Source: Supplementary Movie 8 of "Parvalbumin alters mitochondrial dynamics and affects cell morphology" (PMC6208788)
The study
The authors use MDCK dog kidney epithelial cells in three stable lines (control without detectable parvalbumin, parvalbumin-overexpressing, and overexpressing with parvalbumin knocked down by shRNA) and compare their mitochondria and cell shape.

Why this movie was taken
It is one of a set with one representative cell per line; by file order this is the parvalbumin-overexpressing line (no label in the frames confirms it). The living cell carries mEOS2, a photoconvertible fluorescent protein targeted to mitochondria. Unconverted mitochondria are green. A few mitochondria, in small selected regions at the cell periphery or apart from clusters, are switched to red with a brief 405 nm laser pulse; mixing of green and red contents gives yellow-orange. Single panel, confocal, one image every 10 s for about 10 min (printed clock 0 to 590 s), at 37 °C. Scale bar 20 µm.

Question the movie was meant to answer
How do individual mitochondria move in this cell, and do the marked ones touch, fuse with or split from others over 10 min?

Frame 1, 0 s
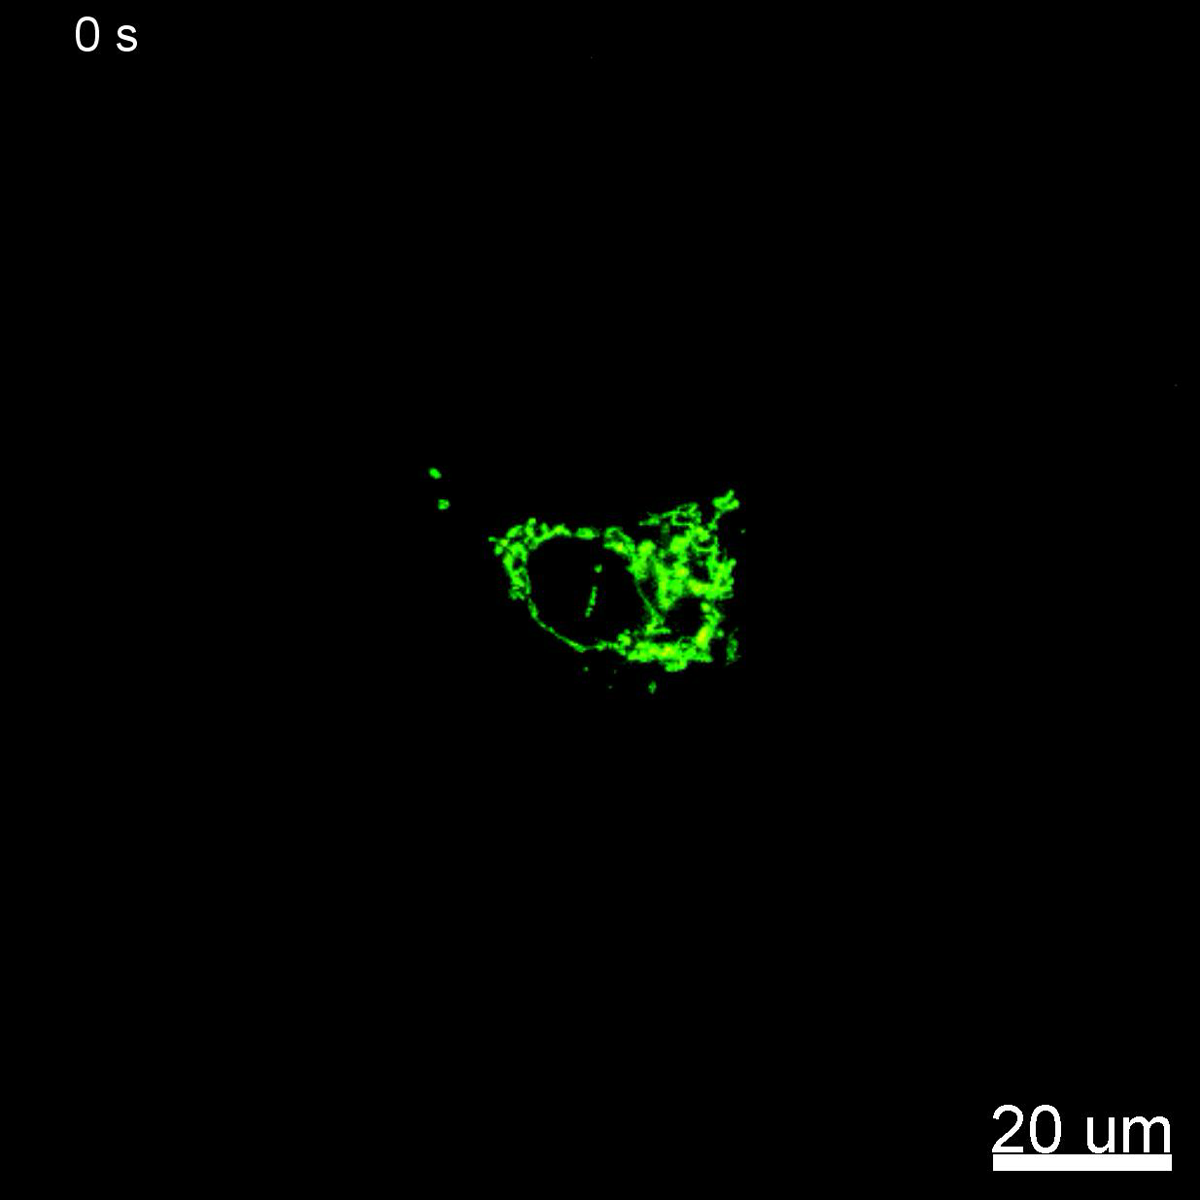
This epithelial cell keeps its mitochondria in a network that, in mammalian cells generally, is remodelled continually: kinesin and dynein carry the organelles along microtubules, mitofusins and OPA1 fuse them, and Drp1 divides them. Calcium affects several of these steps; for instance, it can halt transport through Miro. Parvalbumin, a slow cytosolic calcium buffer, could therefore alter mitochondrial amount, position or behaviour, and this is probably the overexpressing line.

The mEOS2 sits inside mitochondria, so photoconverting a few marks their contents. If a marked mitochondrion fuses with an unmarked one, the two forms should mix and spread through the joined organelle; simple contact or overlap should leave them separate.

At the start, essentially all the mEOS2 reads as unconverted; warmer spots in the densest clusters may only be strong signal, so no marked mitochondrion can be identified yet. Mitochondria ring the unlabelled nucleus, about 13 µm across, and crowd to one side of it, where single organelles cannot be resolved. A thin tubule follows the nuclear edge, and a short row crosses the nuclear area, probably above, below or in a fold of the nucleus. Two mitochondria lie alone several micrometres beyond the ring, probably in thin peripheral cytoplasm, making them the easiest to follow. One frame cannot show movement or connectivity.

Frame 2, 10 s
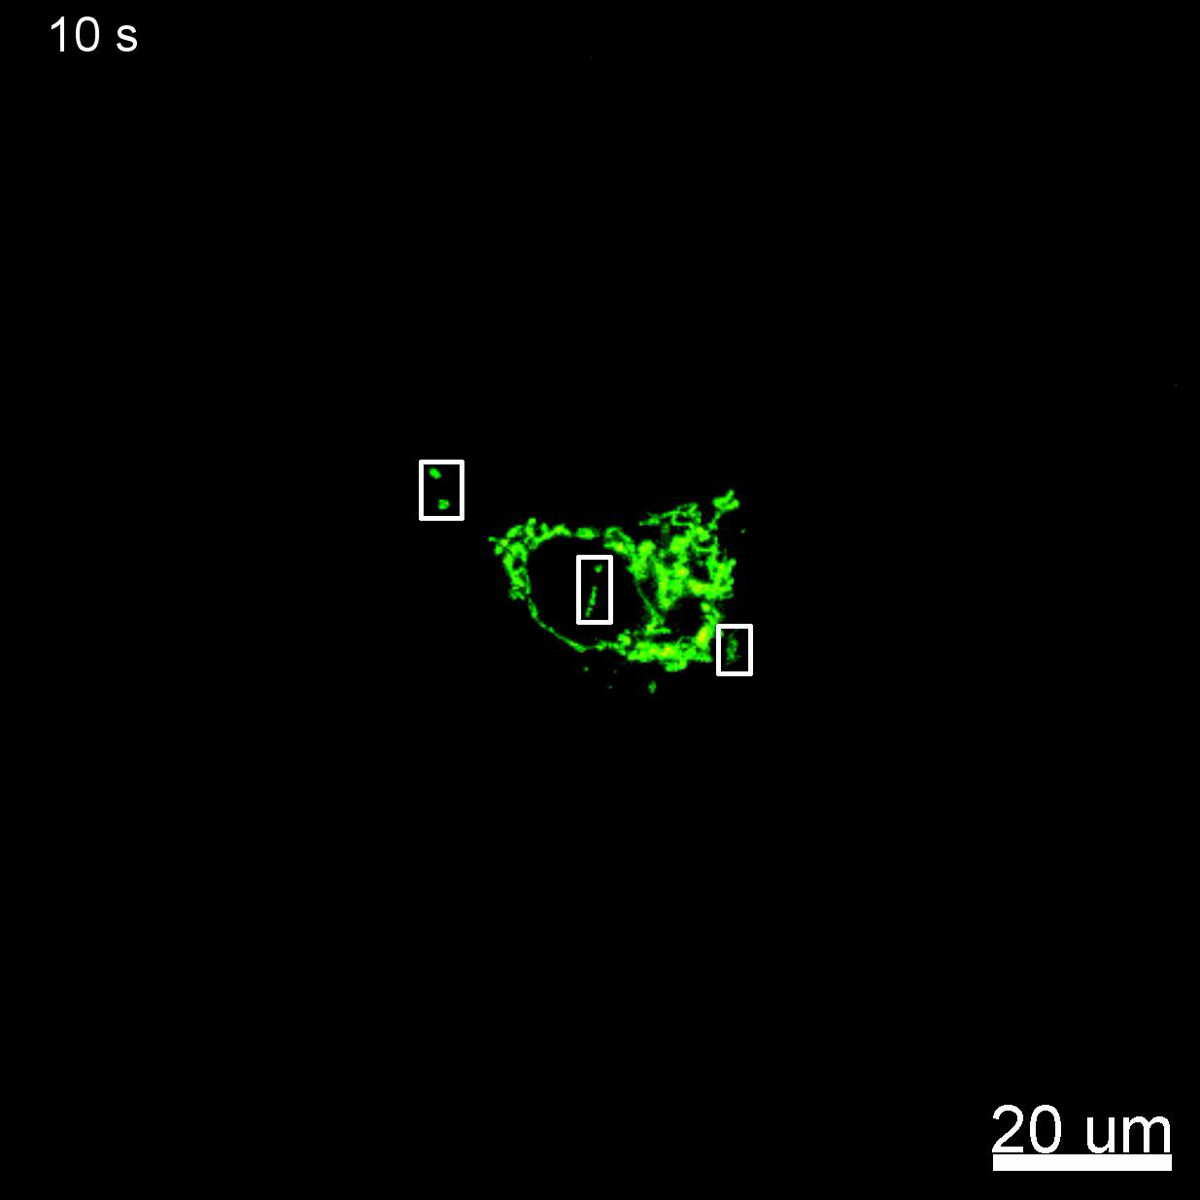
No movement can be read from these 10 s: the cell is the same image shown again with the boxes added, so the ring around the nucleus, the dense clusters and the isolated organelles match exactly. This says nothing about how mobile the mitochondria are.

The boxes probably mark the regions chosen for photoconversion: the two lone peripheral mitochondria, the short row over the nuclear area, and a faint group just outside the dense cluster. The mEOS2 inside them still reads as unconverted, so the 405 nm pulse has probably not yet acted, and this serves as the baseline. The three sites should offer different chances to fuse. The lone pair has no visible partner within several micrometres and would have to be transported first, whereas the faint group lies within a micrometre or two of the network. A compact unmarked mitochondrion sits right at the edge of the third box and may catch part of the pulse.

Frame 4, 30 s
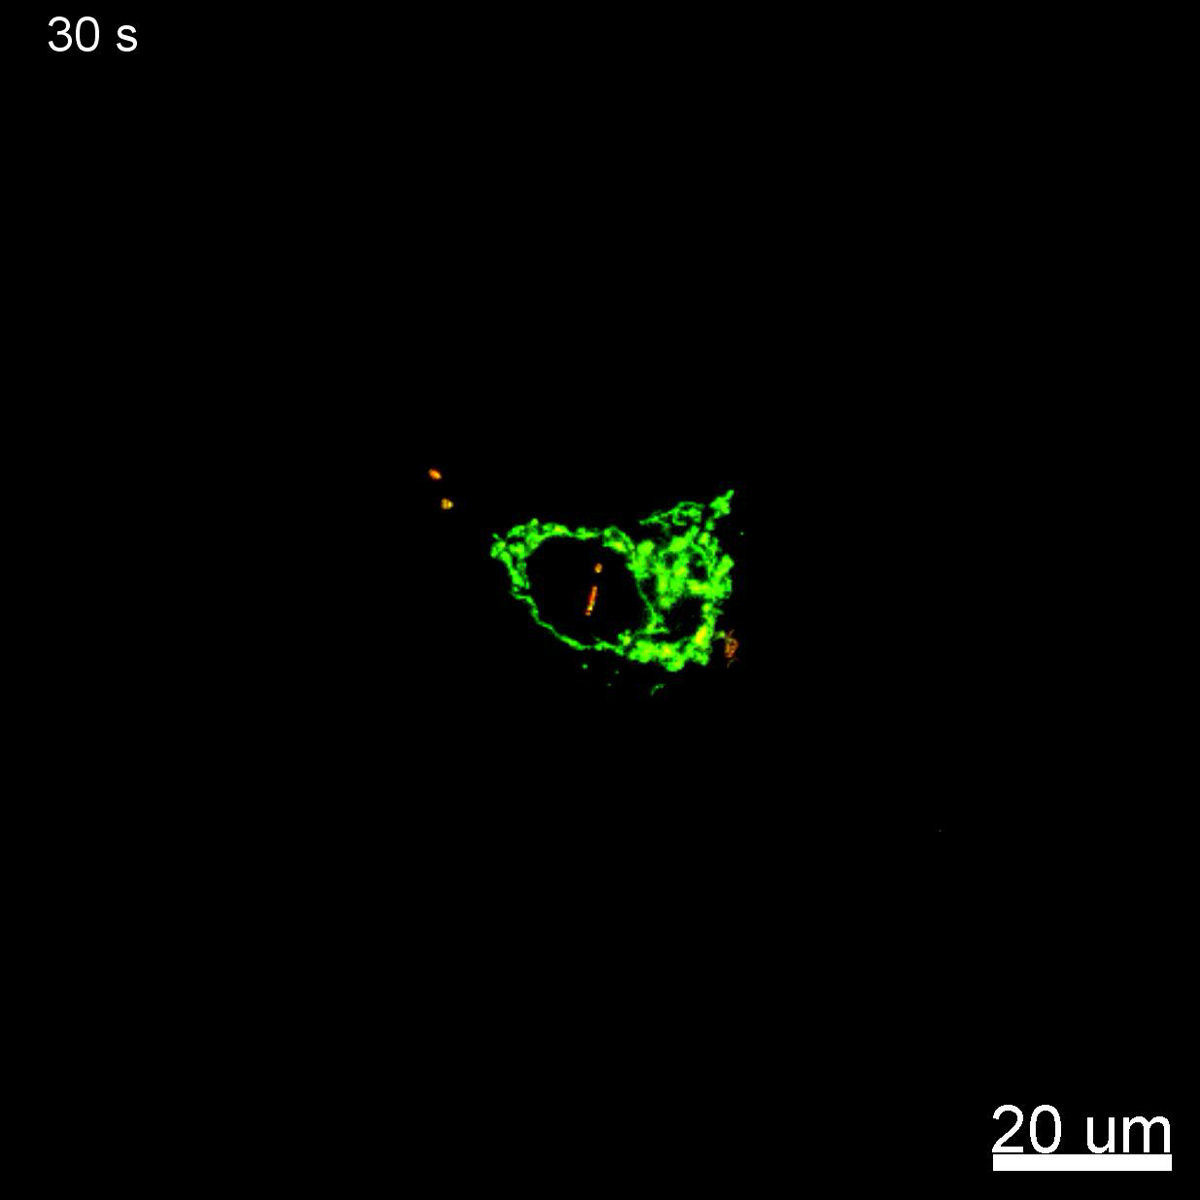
The 405 nm pulse has now acted, so the three chosen groups carry photoconverted mEOS2 by 20 s. Their blended signal most likely reflects incomplete conversion rather than fusion, because it appeared in all three places at once. The compact mitochondrion at the edge of the third box was also partly converted: its converted share of the signal rises from about 0.17 to 0.37 with the pulse, so its mixed signal owes nothing to fusion and should not be read that way if it persists. The warm spots in the dense cluster preceded the pulse and are therefore probably just strong signal.

The converted protein stays within the marked organelles. Matrix proteins in other cells spread through a continuous mitochondrion within about 2 s of photoactivation (PMC3981180), so even the faint group beside the dense network probably has a separate matrix, despite lying almost against it. No fusion or division is evident.

Between 10 and 20 s, the inner lone mitochondrion shifted by about 0.4 µm, and an unmarked one below the network changed from a compact spot to a curved thread, perhaps by bending or changing focal depth. The 30 s image repeats the 20 s one without boxes, so it adds nothing about mobility.

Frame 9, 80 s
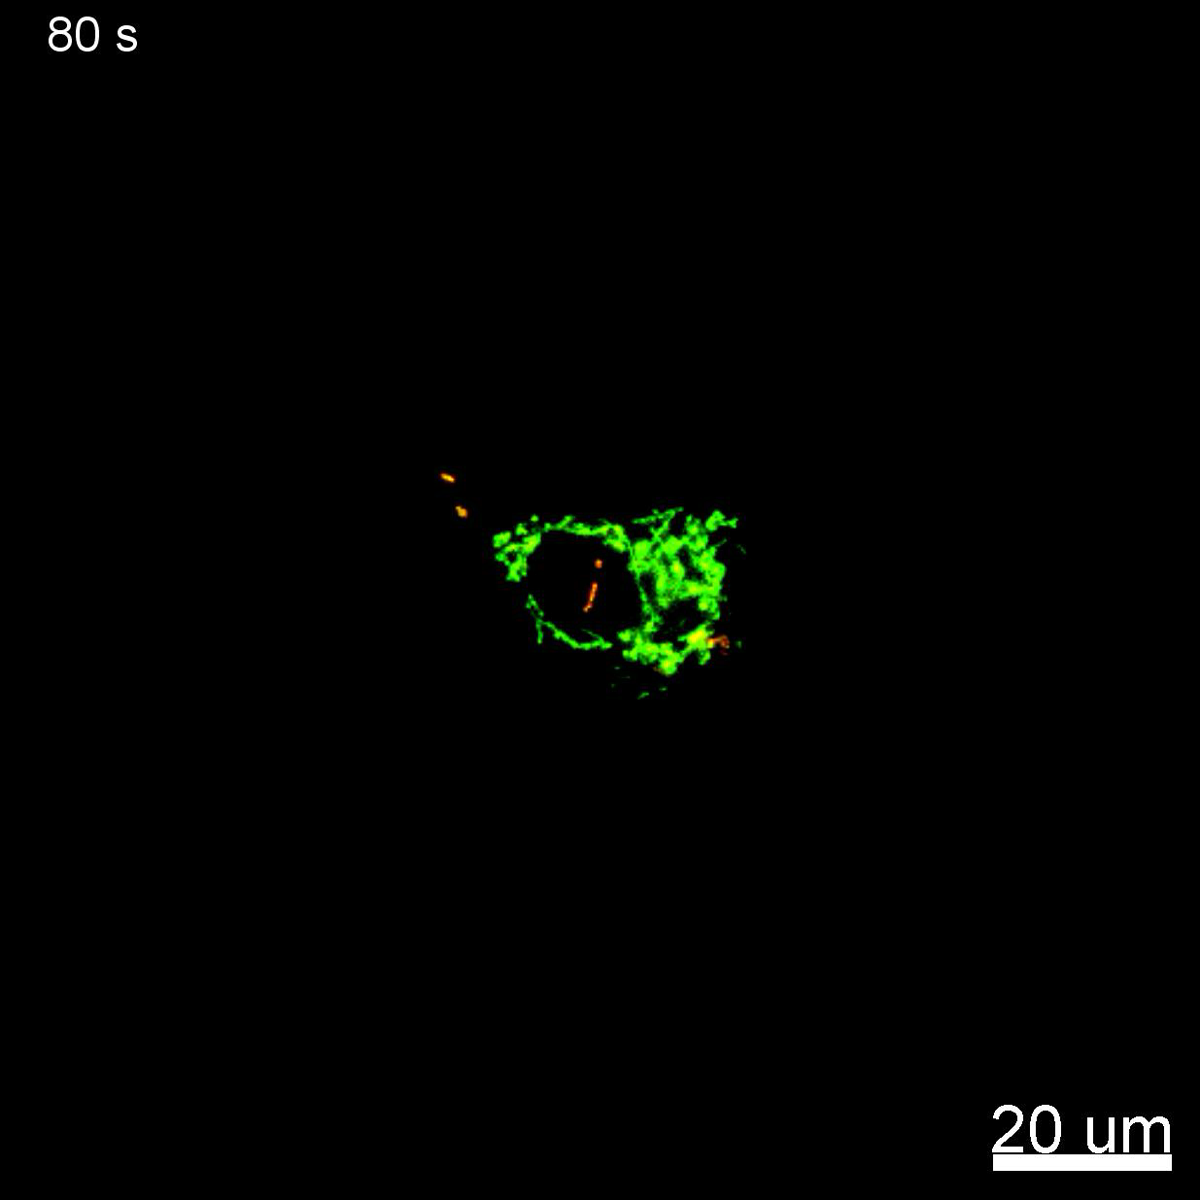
The mitochondria are clearly mobile, and most of the movement so far falls between 60 and 80 s; the 50 s and 70 s images repeat the ones before them, so it cannot be timed more closely. The marked lone pair travels about 1.4 µm toward the nucleus, narrowing the inner member's gap to the network from about 5 to 4 µm. Dynein could pull both along microtubules, but they keep nearly the same spacing while the network's opposite tip also draws in, so retracting cytoplasm could be carrying them. The nuclear row shifts far less, which argues against simple stage drift.

By 60 s, the thin tubule has lost its visible link with the ring on the side facing the pair, and by 80 s the gap is wider and the tubule carries a side branch near its free end. Drp1-mediated division or pulling apart could explain the gap, as could tilting out of the confocal plane.

The marked group beside the dense cluster now presses against or overlaps it. Its converted mEOS2 has not visibly spread into the cluster, and the bright cluster spot predates contact, so fusion is not shown.

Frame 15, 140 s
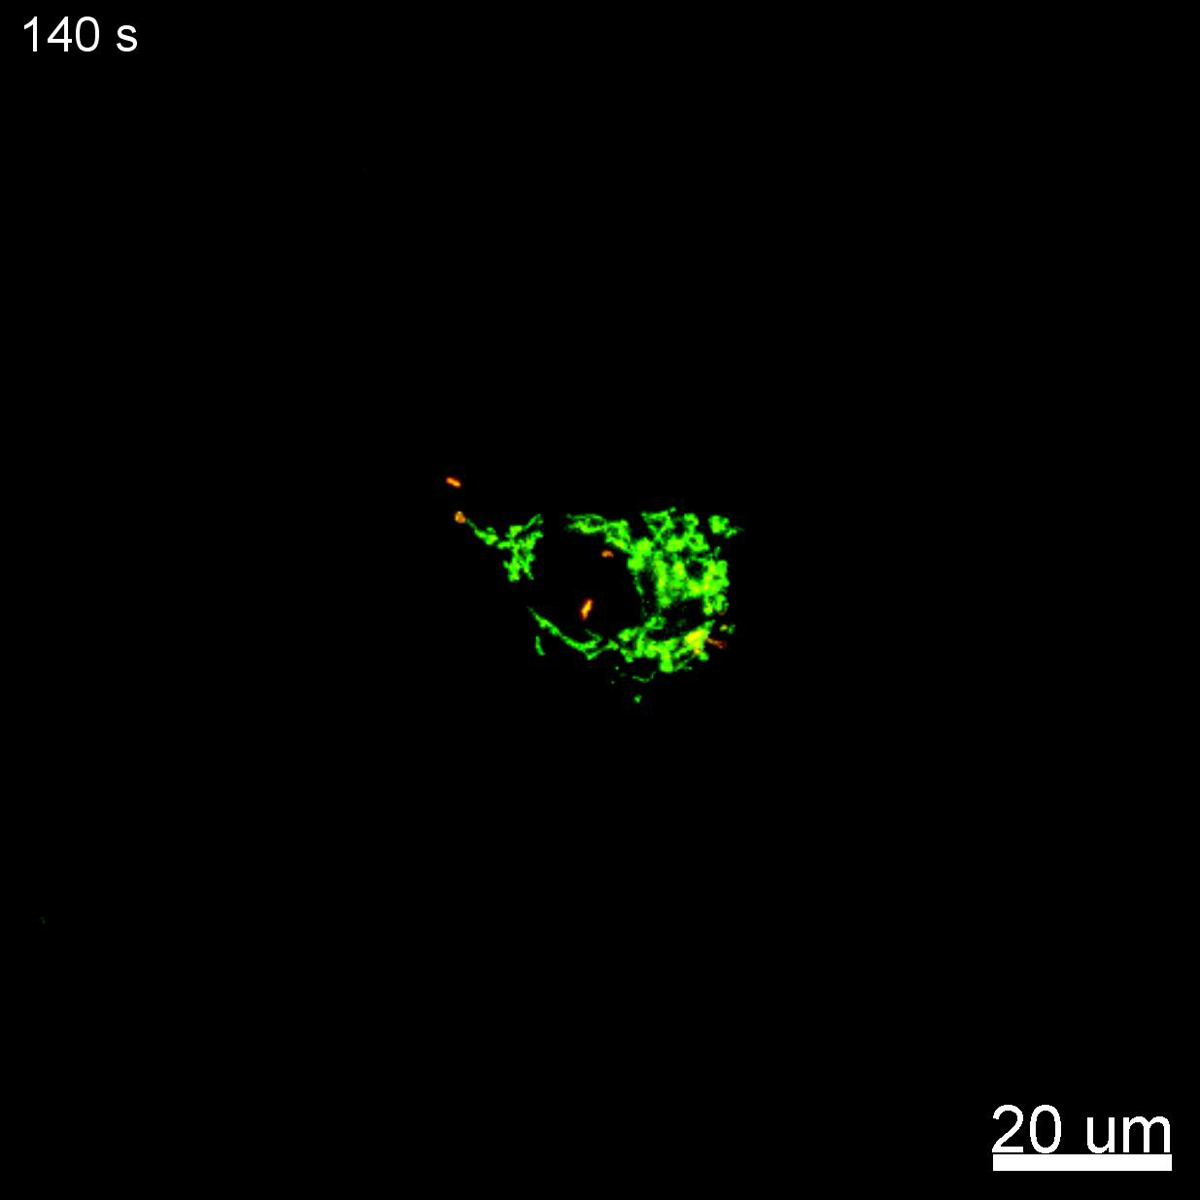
The network has now reached toward the marked pair: between 130 and 140 s, the unmarked cluster sends out a thin tubule that crosses roughly 3 µm and meets the inner mitochondrion, which hardly moves. That speed, about 0.3 µm/s, fits motor-driven extension along a microtubule, probably by kinesin. Converted mEOS2 has not visibly entered the tubule, so this is apparent contact, not demonstrated fusion. The pair's spacing shrinks from about 4 to 3 µm by 110 s, then recovers; this independent movement makes passive carriage by retracting cytoplasm a less complete explanation than I suggested.

Over the nucleus, the marked rod shortens and brightens between 100 and 110 s, while its small neighbour drifts away. Contraction or tilting fits better than division, since no new fragment appears.

The tubule's side branch parts from it by 120 s and stays a separate thread through 140 s. Both pieces remain sharp, so fission, or the end of a contact between two mitochondria, fits better than loss of focus. The ring also opens beside the extending cluster from about 110 s, through fission, movement or focus. The marked group at the dense cluster changes shape without clear spread.

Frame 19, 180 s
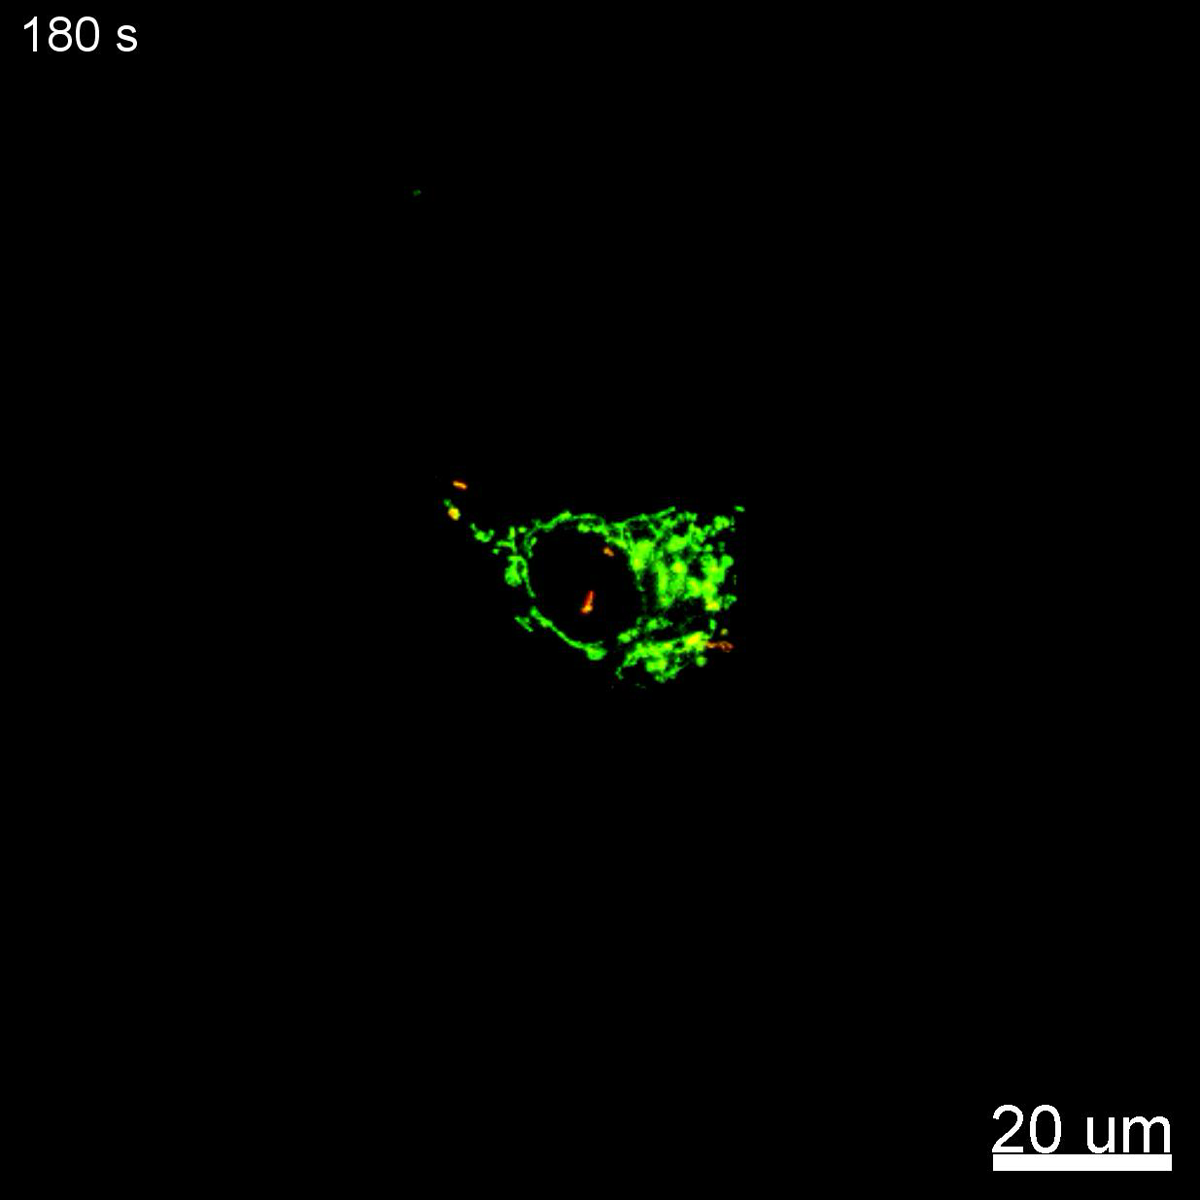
The inner mitochondrion of the marked pair is now the best candidate for content exchange. The unmarked tubule's tip separates from its cluster and sits against this organelle by 160 s, and the marked mitochondrion's signal shifts toward unconverted mEOS2 between 160 and 180 s while its outer neighbour changes little. A brief fusion could mix the two matrices this way. However, a small unmarked piece now lies on its far side with no obvious converted protein, so a fragment may simply have slid past and overlapped it. Whether the mixed signal persists after they separate will help decide.

The mitochondrial ring closes again along the nuclear edge as thin tubules reappear by 180 s, so that opening was more likely movement or loss of focus than fission. The former side branch behaves differently: it drifts off the tubule and turns at 150–160 s, then returns beside it by 170–180 s while still separate, so that break was not a momentary flicker. Elsewhere, the ring's lower tubule parts from the dense cluster, leaving a swollen end; either fission or focus could explain this.

The nuclear rod lengthens again without losing its converted signal, supporting reversible shape change or tilting. The marked group beside the dense cluster forms a loop without clear spread.

